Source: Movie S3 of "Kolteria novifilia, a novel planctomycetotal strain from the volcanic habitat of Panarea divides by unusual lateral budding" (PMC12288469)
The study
The authors isolate a new member of the phylum Planctomycetota from gelatinous material at a shallow-sea hydrothermal vent site near Panarea, Italy, and describe its phylogeny, cell shape, physiology, genome and cell division. Planctomycetes lack most of the usual bacterial cell division genes, and different members divide by budding or by binary fission.

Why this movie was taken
It is one of three time-lapse movies made to compare how planctomycetes divide; the other two show Planctopirus limnophila and Gemmata obscuriglobus. This one shows live, untreated Pan216T cells in a single panel of transmitted light (it looks like phase contrast; 100x oil objective). No fluorescent marker is described, so the blue tint of the cells should not be read as a reporter. Cells were held in a microfluidic plate with flowing medium or on a 1% agarose pad; which one is not stated. The printed clock runs from 1 h to 4 h. There is a scale bar, but its length is not stated for this movie; Pan216T cells average about 1.7 by 1.1 µm.

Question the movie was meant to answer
How do Pan216T cells divide, where on the cell does a new cell form, and how long does it take?

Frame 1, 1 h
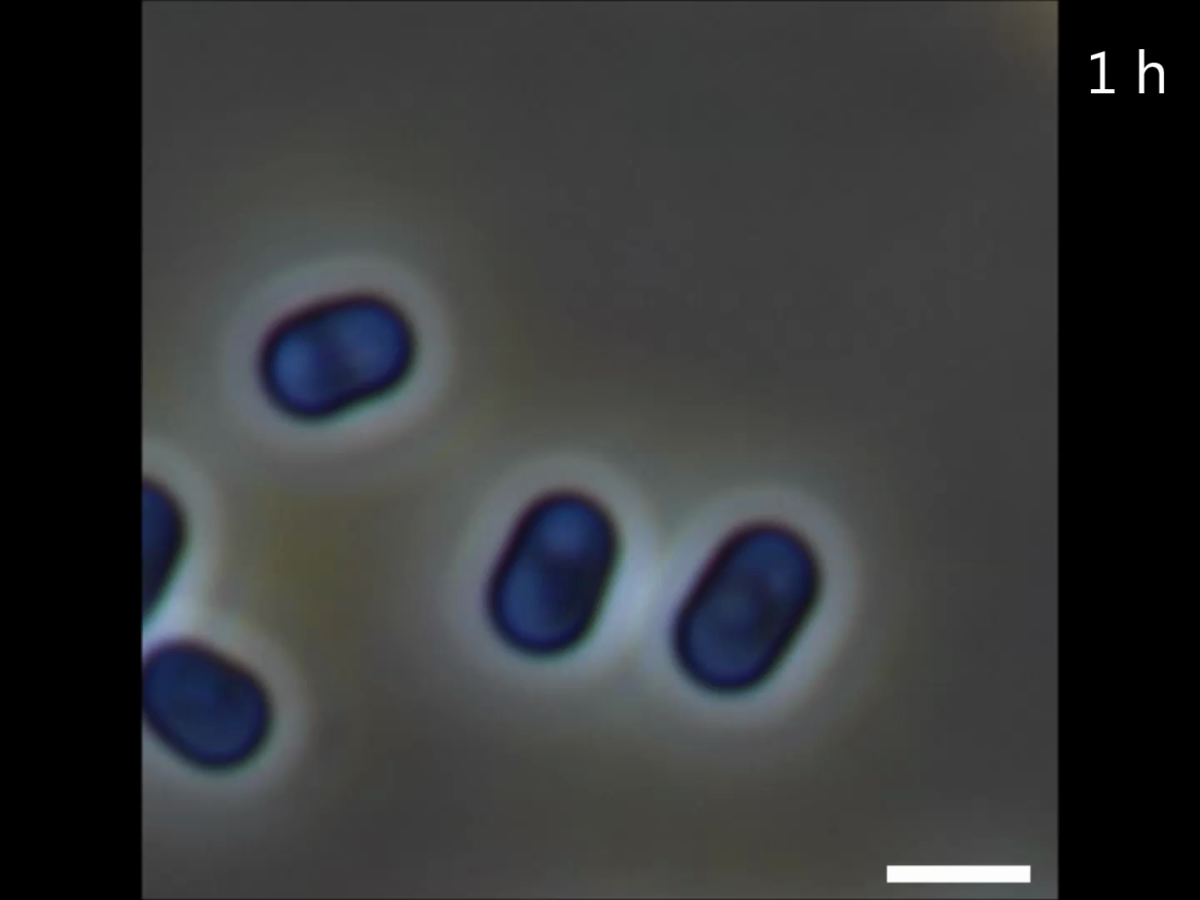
These are live Pan216T cells, short rod-shaped planctomycetes with a Gram-negative-type envelope around a cytoplasm holding the DNA and ribosomes. Most bacteria divide by assembling an FtsZ ring at mid-cell, which directs wall synthesis inward; known planctomycetes lack FtsZ and many of its partners, yet still split or bud. The movie tests which route this strain takes. In binary fission, the whole cell would lengthen and pinch near its middle into two similar halves. In budding, a small outgrowth would appear at one site, usually a pole, and enlarge while the mother kept its shape.

At 1 h the cells are mostly between divisions or preparing for one: the fully visible rods have smooth, rounded poles, with no bud or stalk. The most isolated cell may be furthest along, since a darker band crosses its middle between two paler halves and its flank dips slightly there. That could be an early constriction, but unlabelled contrast reports density and thickness, so the band could equally be dense cytoplasm between separated nucleoids, or a condensed nucleoid itself. The two neighbouring rods lie close but are separate, and whether they are sisters cannot be told. If that dip deepens, fission gains support; a polar bulge would point to budding.

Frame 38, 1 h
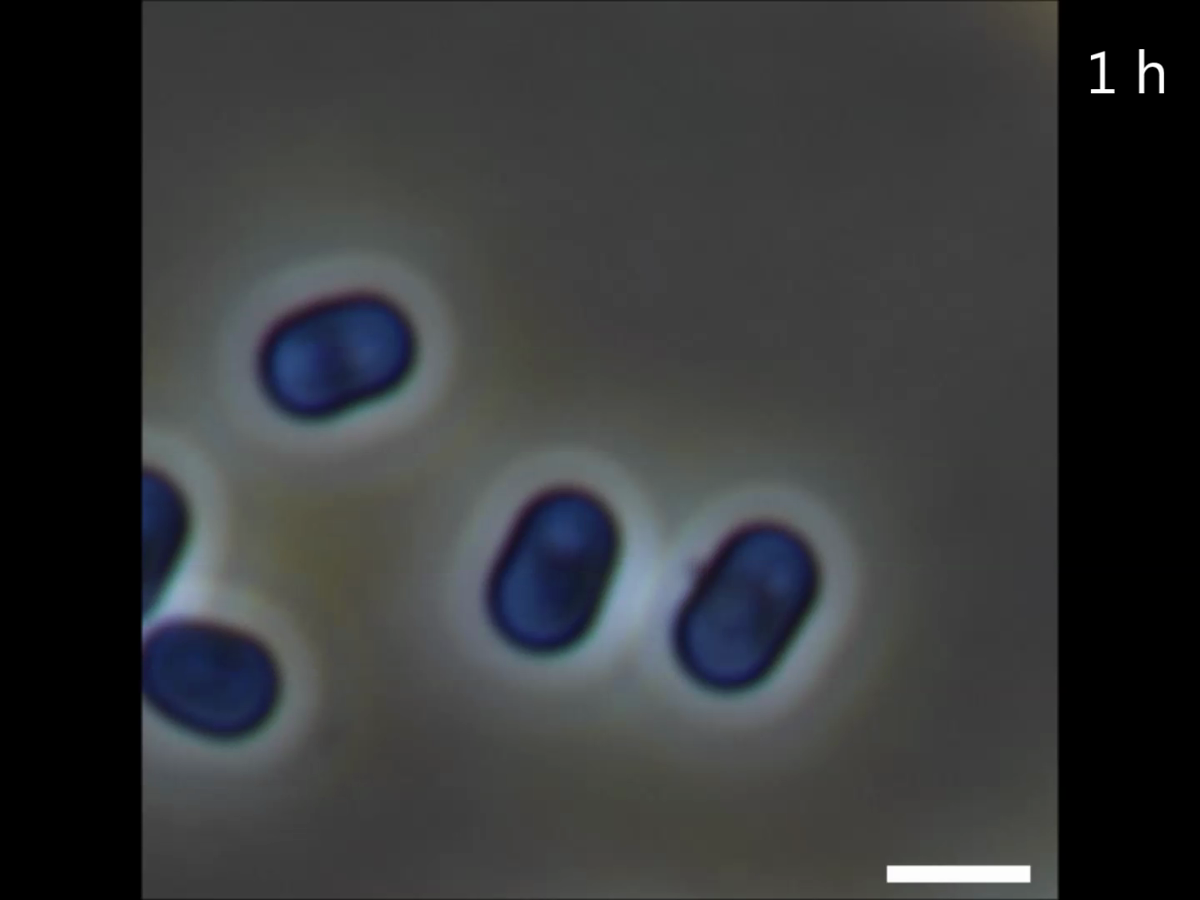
The cells are still growing rather than splitting, and the one possible sign of division is on a flank, away from the poles. The more outlying rod of the close pair now has a tiny dark spot on the side facing its neighbour, roughly halfway along. It could be a nascent bud, where the cell has locally loosened its wall and pushed its envelope outward, but it appears only at the end of the interval, so a particle stuck to the surface is equally possible. A bud should stay put and enlarge. My first note looked for buds mainly at a pole; the flank must be watched too.

The isolated cell keeps its mid-cell band, but its dip has not deepened, which weakens the case for constriction there. It and the inner rod of the pair have lengthened slightly at most. The rod at the field edge pivots gradually without pinching, probably pushed by growing neighbours or carried by flow.

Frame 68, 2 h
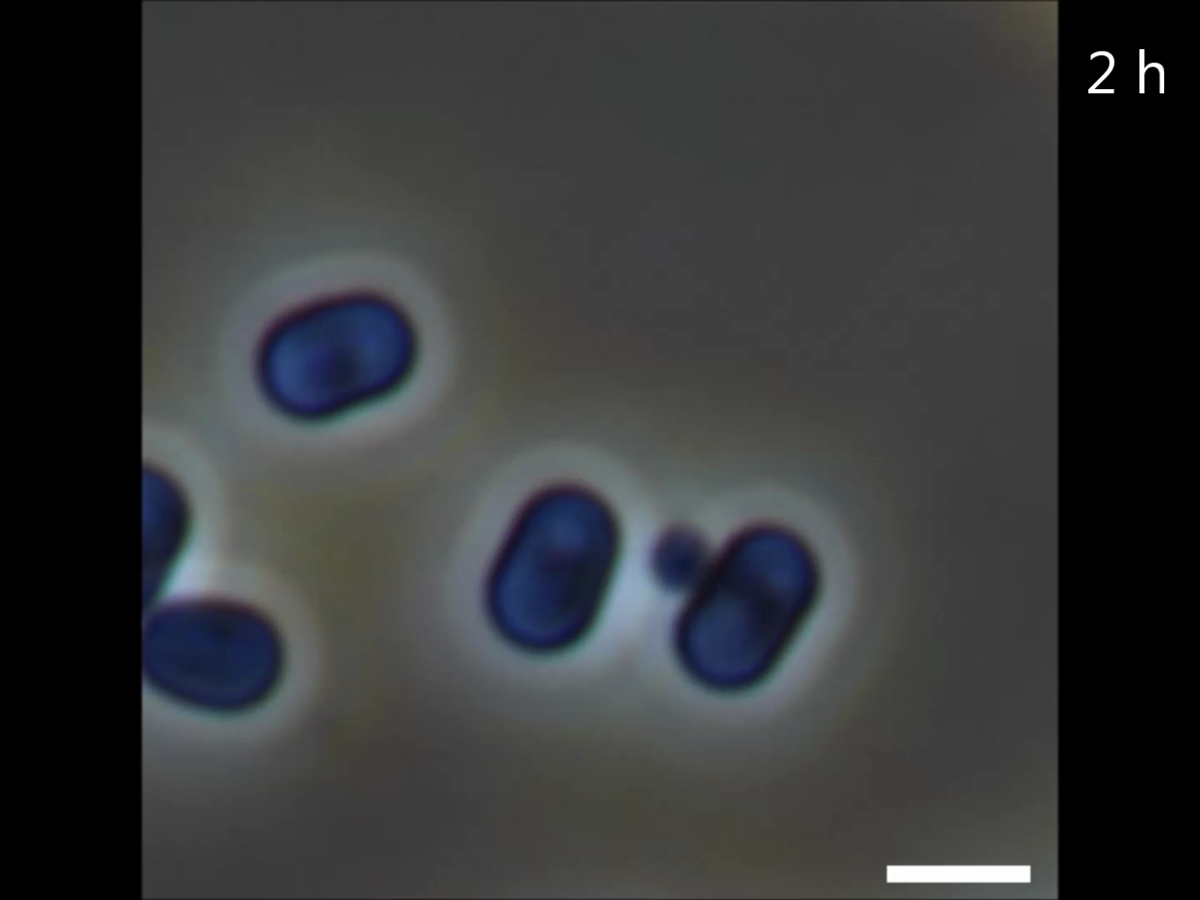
The outlying rod of the pair is budding sideways from mid-cell. The spot on its flank stays at the same site, within a few percent of the mother's midpoint, and swells in about half an hour into a rounded bud nearly half the mother's width. Meanwhile the mother keeps her outline and loses only a few percent of her size. Sustained growth at a fixed site makes a stuck particle unlikely, so the earlier doubt can be dropped, and it argues against fission in this cell. Growth is asymmetric: the mother probably directs new envelope and wall material to this one patch, with turgor pushing it outward. The bud looks paler, as expected for a thinner body. Whether it yet holds DNA cannot be seen; in another planctomycete, Gemmata obscuriglobus, the earliest buds have no stainable DNA (PMC2656463).

A faint dark zone that the mother already carried now deepens into a band near the bud's level, without any pinching. It might reflect nucleoids rearranging for transfer, but that is a guess. The isolated cell's band has shrunk to a patch with no deeper dip, so I no longer read it as early constriction. No other visible cell has budded, so the cells are unsynchronised.

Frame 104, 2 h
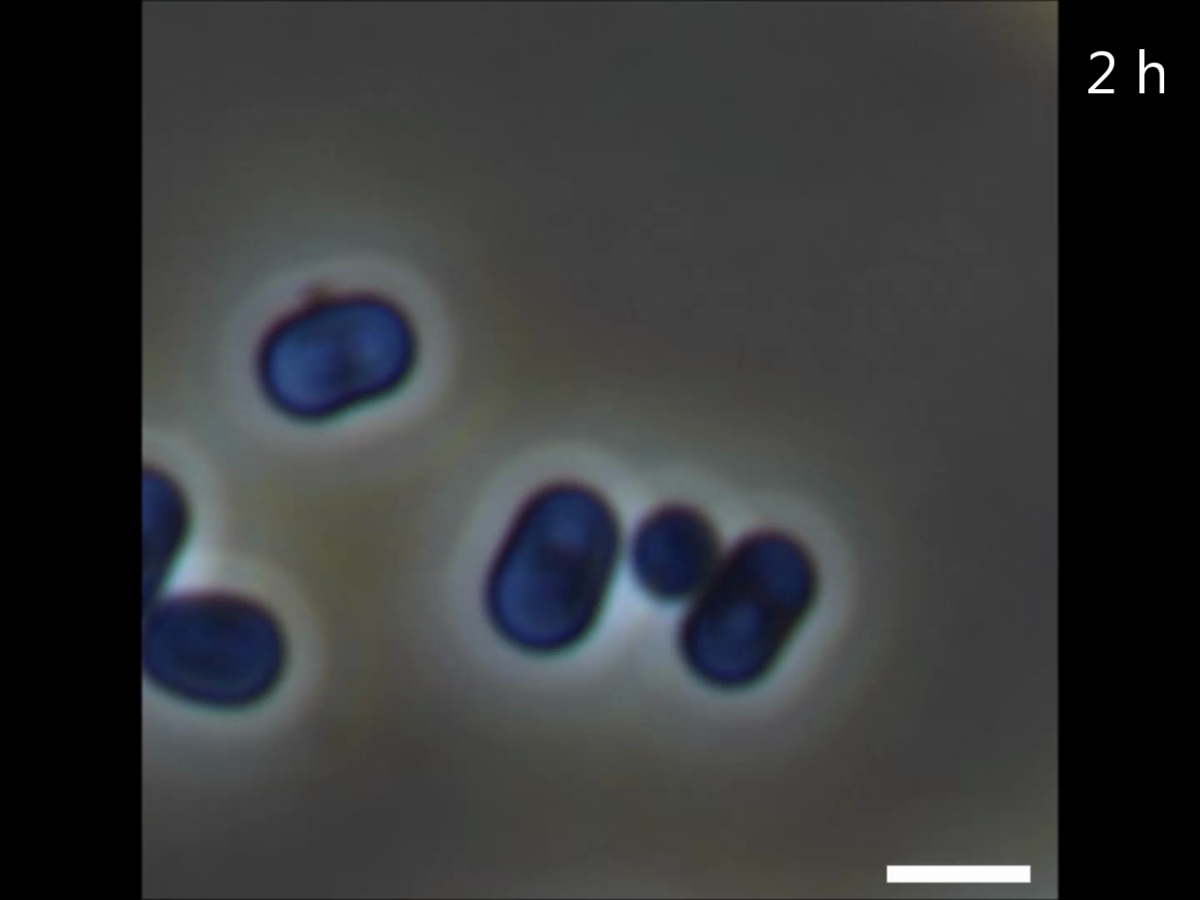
The lateral bud is filling out into a daughter, and the mother is visibly paying for it. The bud widens from about half the mother's width to roughly three quarters of it, becoming denser and slightly oval as its body thickens. Meanwhile the mother becomes both shorter, by about 6%, and narrower. Treating both bodies as round in cross-section, she loses about a fifth of her volume, close to what the bud gains over the same time. The inner rod next to them does not shrink, so a focus change cannot explain it. The bud is therefore probably filled mainly by cytoplasm passing through the junction, with new synthesis needed chiefly to build its envelope; the flow itself is not visible. The mother's dark band persists at bud level without pinching; whether it marks DNA on its way to the bud cannot be told. The two remain in contact, and separation is not visible.

At the very end, the isolated cell gains a tiny spot on its flank near mid-cell, opposite the dip. It is probably another bud starting, which would make lateral budding a repeated pattern, but it must persist and enlarge to rule out debris.

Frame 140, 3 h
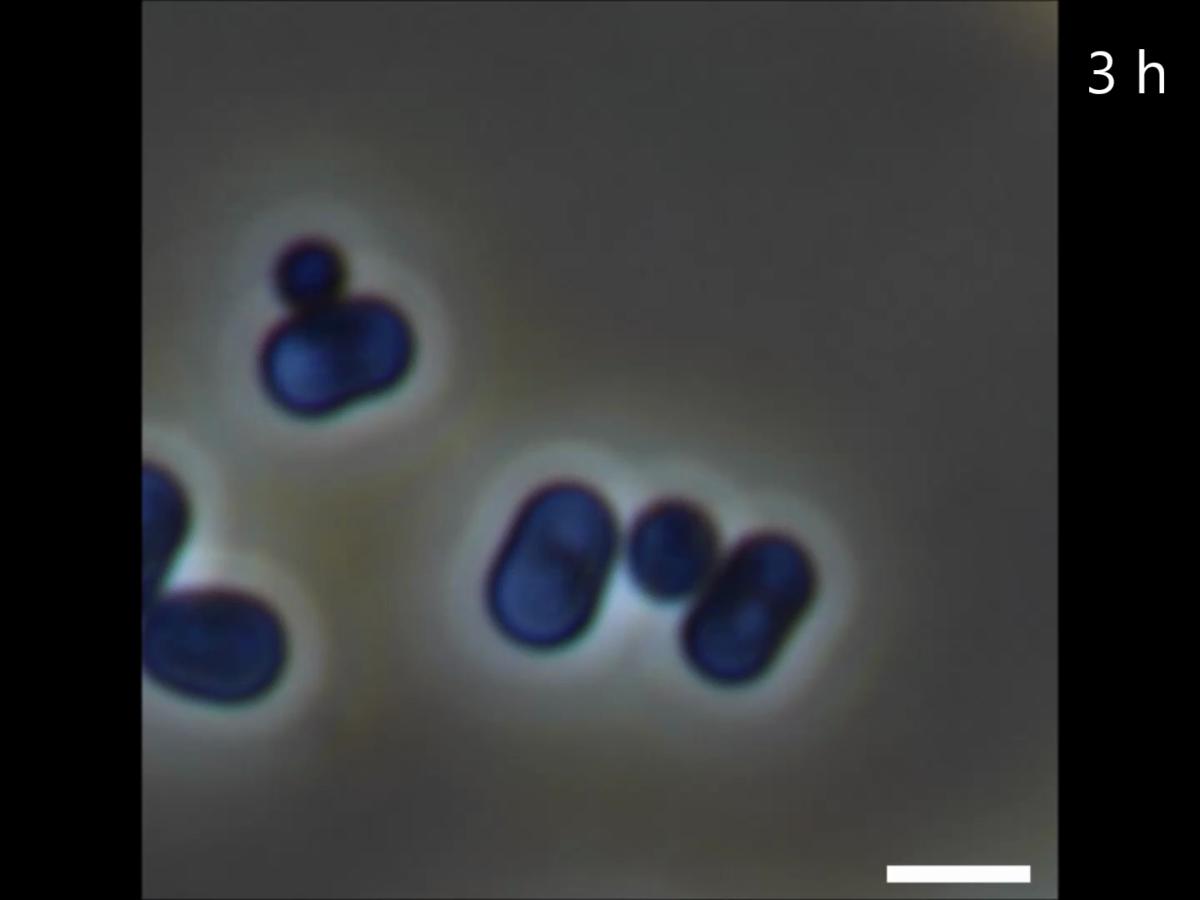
Lateral budding now repeats in a second cell, so it looks like this strain's normal way of dividing rather than one cell's accident. The isolated cell's spot stays at its site on the flank near mid-cell and swells steadily into a round bud a little over half the mother's width, while the mother loses only a few percent of her size. That settles the debris question. The bud meets the mother only at a narrow junction and moves outward as it enlarges, as if new envelope is added to the bud beyond a restricted neck, though the insertion site cannot be seen. Its initial faintness probably reflects a very thin body.

As in the first mother, a dark zone spreads across the cell at bud level once the bud is this large. The repeat links it to budding, perhaps through nucleoid rearrangement before DNA transfer, though bud-edge optics may contribute.

The first pair passes from fast filling to slow growth. The daughter still lengthens by about a tenth, and her mother shrinks to her smallest size, about a third below her starting volume, before both level off. The daughter's volume roughly matches what the mother has lost since budding began. They still touch; separation remains undetermined.

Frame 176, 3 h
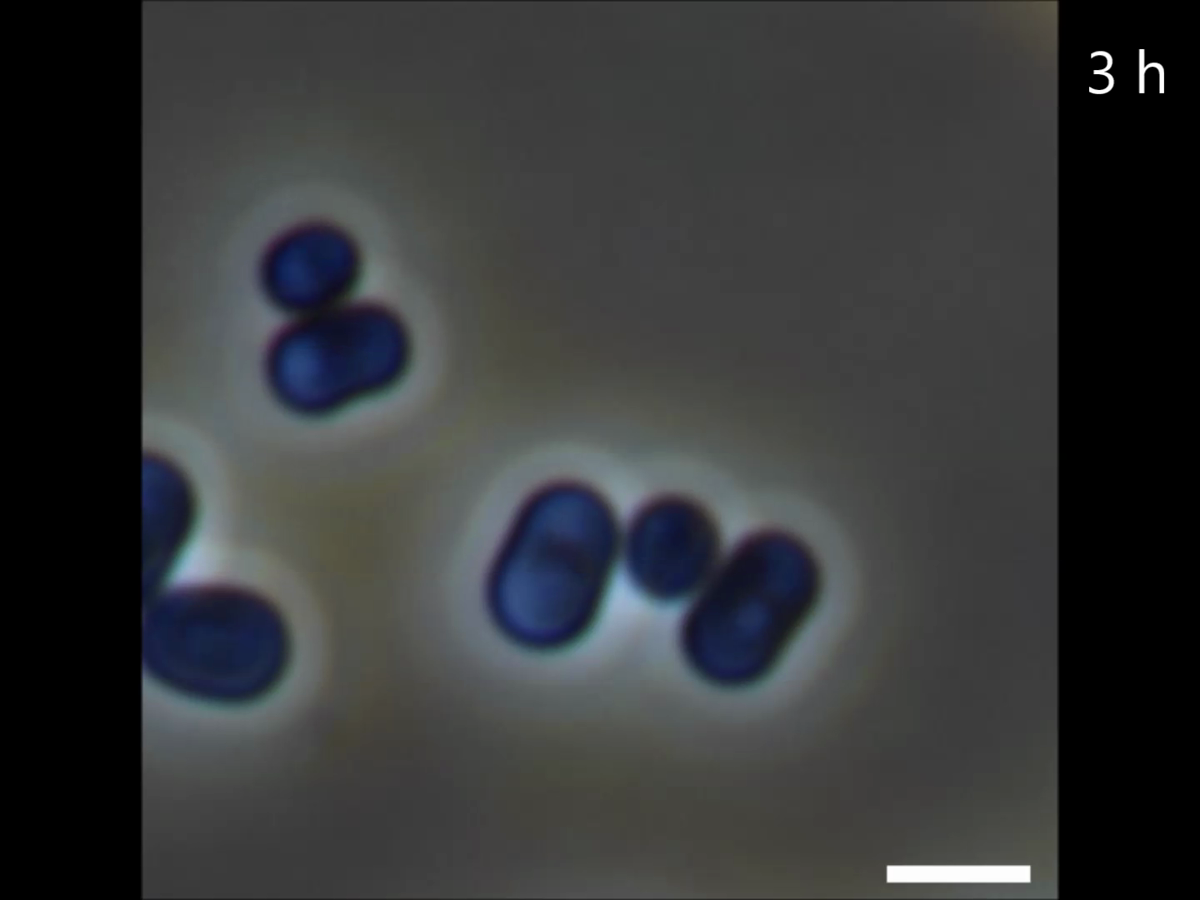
The second mother now repeats the first mother's filling phase: her bud becomes a daughter while she shrinks clearly. The bud grows from a little over half her width to nearly her full width and turns from round to oval, widening quickly at first and then more slowly. Her length and her width each fall by somewhat under a tenth, which together take away over a fifth of her volume. The inner rod keeps its size over the same time, so this is not a focus change. The volume she loses is about what the daughter gains, so most of the filling is probably cytoplasm passing through the neck rather than fresh synthesis; the daughter's new envelope must still be built. The neck stays narrow and the pair stay in contact; whether it has sealed cannot be resolved.

The dark band that the inner rod has carried since the start becomes clearer, as the cell body beside it pales, without any visible bud. That weakens the link between the band and budding, unless the band can precede a bud. The first daughter hardly grows, consistent with growth slowing near full bud size.

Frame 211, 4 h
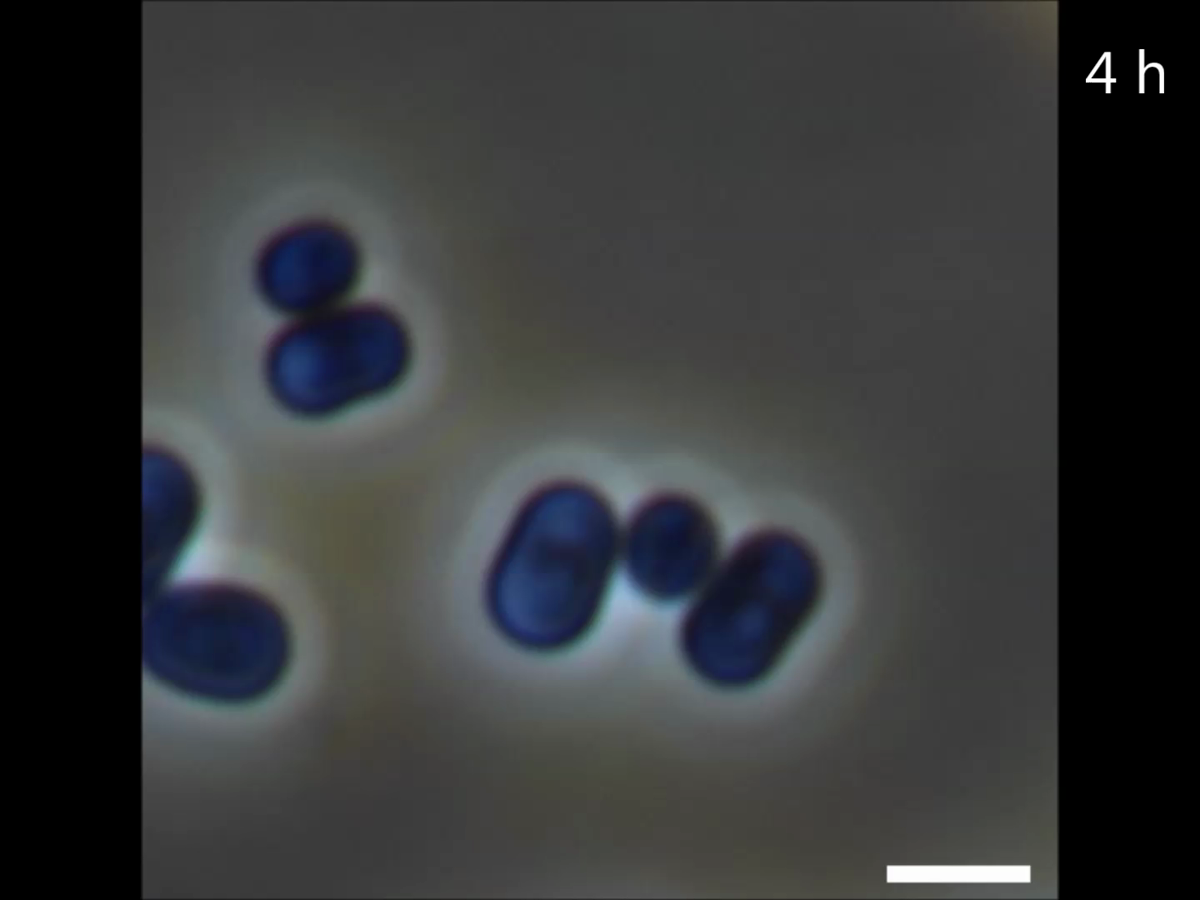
The second daughter is now reaching the plateau the first reached earlier: she lengthens only slightly, while her mother keeps her size. Transfer of volume from the mother has therefore become too small to see, and any remaining growth probably comes from the daughter's own synthesis, or the neck may have closed. Neither pair moves apart, so sealing and release remain unproven. The daughters approach their mothers' width but are only about 60 to 70% as long, so the two products of each division are unequal even after the mother's loss.

In both cells, a bud went from first speck to near-final size in about 70 minutes, if the images within each clock hour are evenly spaced. The first mother has started no new bud since, perhaps because she must regrow or replicate DNA first. The inner rod keeps its mid-cell band without a bud, so the band still cannot be taken as a sign of division.

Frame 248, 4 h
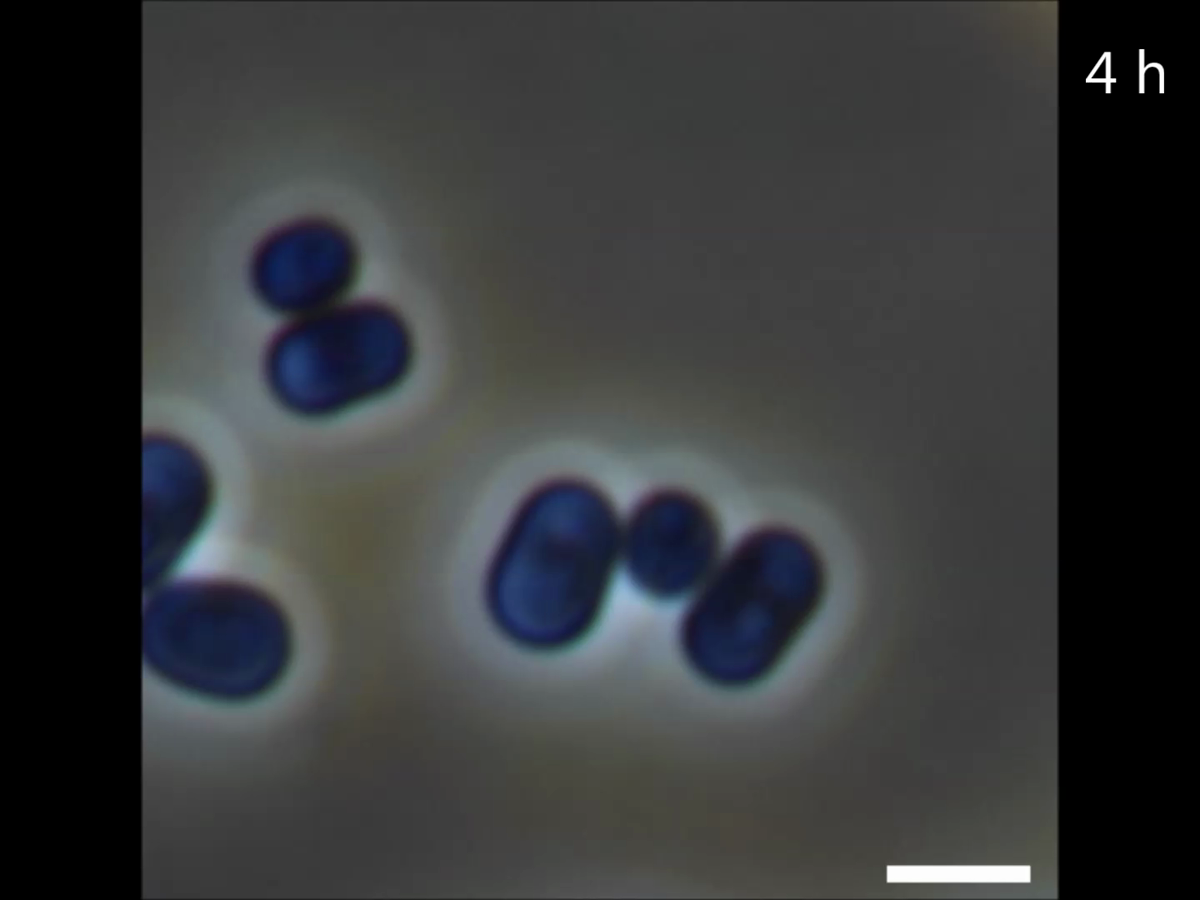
The daughters are now in a slow phase of growth, and neither has visibly separated. The second daughter lengthens by at most a few percent. Her body shifts slightly along the mother's flank, toward one end, while the mother stays put and still touches her. This could mean that the narrow junction is flexible or already weakened, or that the daughter is growing unevenly, but it does not show that the neck has sealed. In many bacteria, closing the cytoplasm and parting the walls are separate steps, so a sealed pair could stay stuck together like this.

The first pair and the inner rod hardly change, and no new bud appears. The first mother is therefore in a pause between buds, but the movie is too short to measure it. The partly visible rod at the field edge edges further into view, probably pushed by growth of neighbours outside the field or lengthening itself; it shows no sign of division.

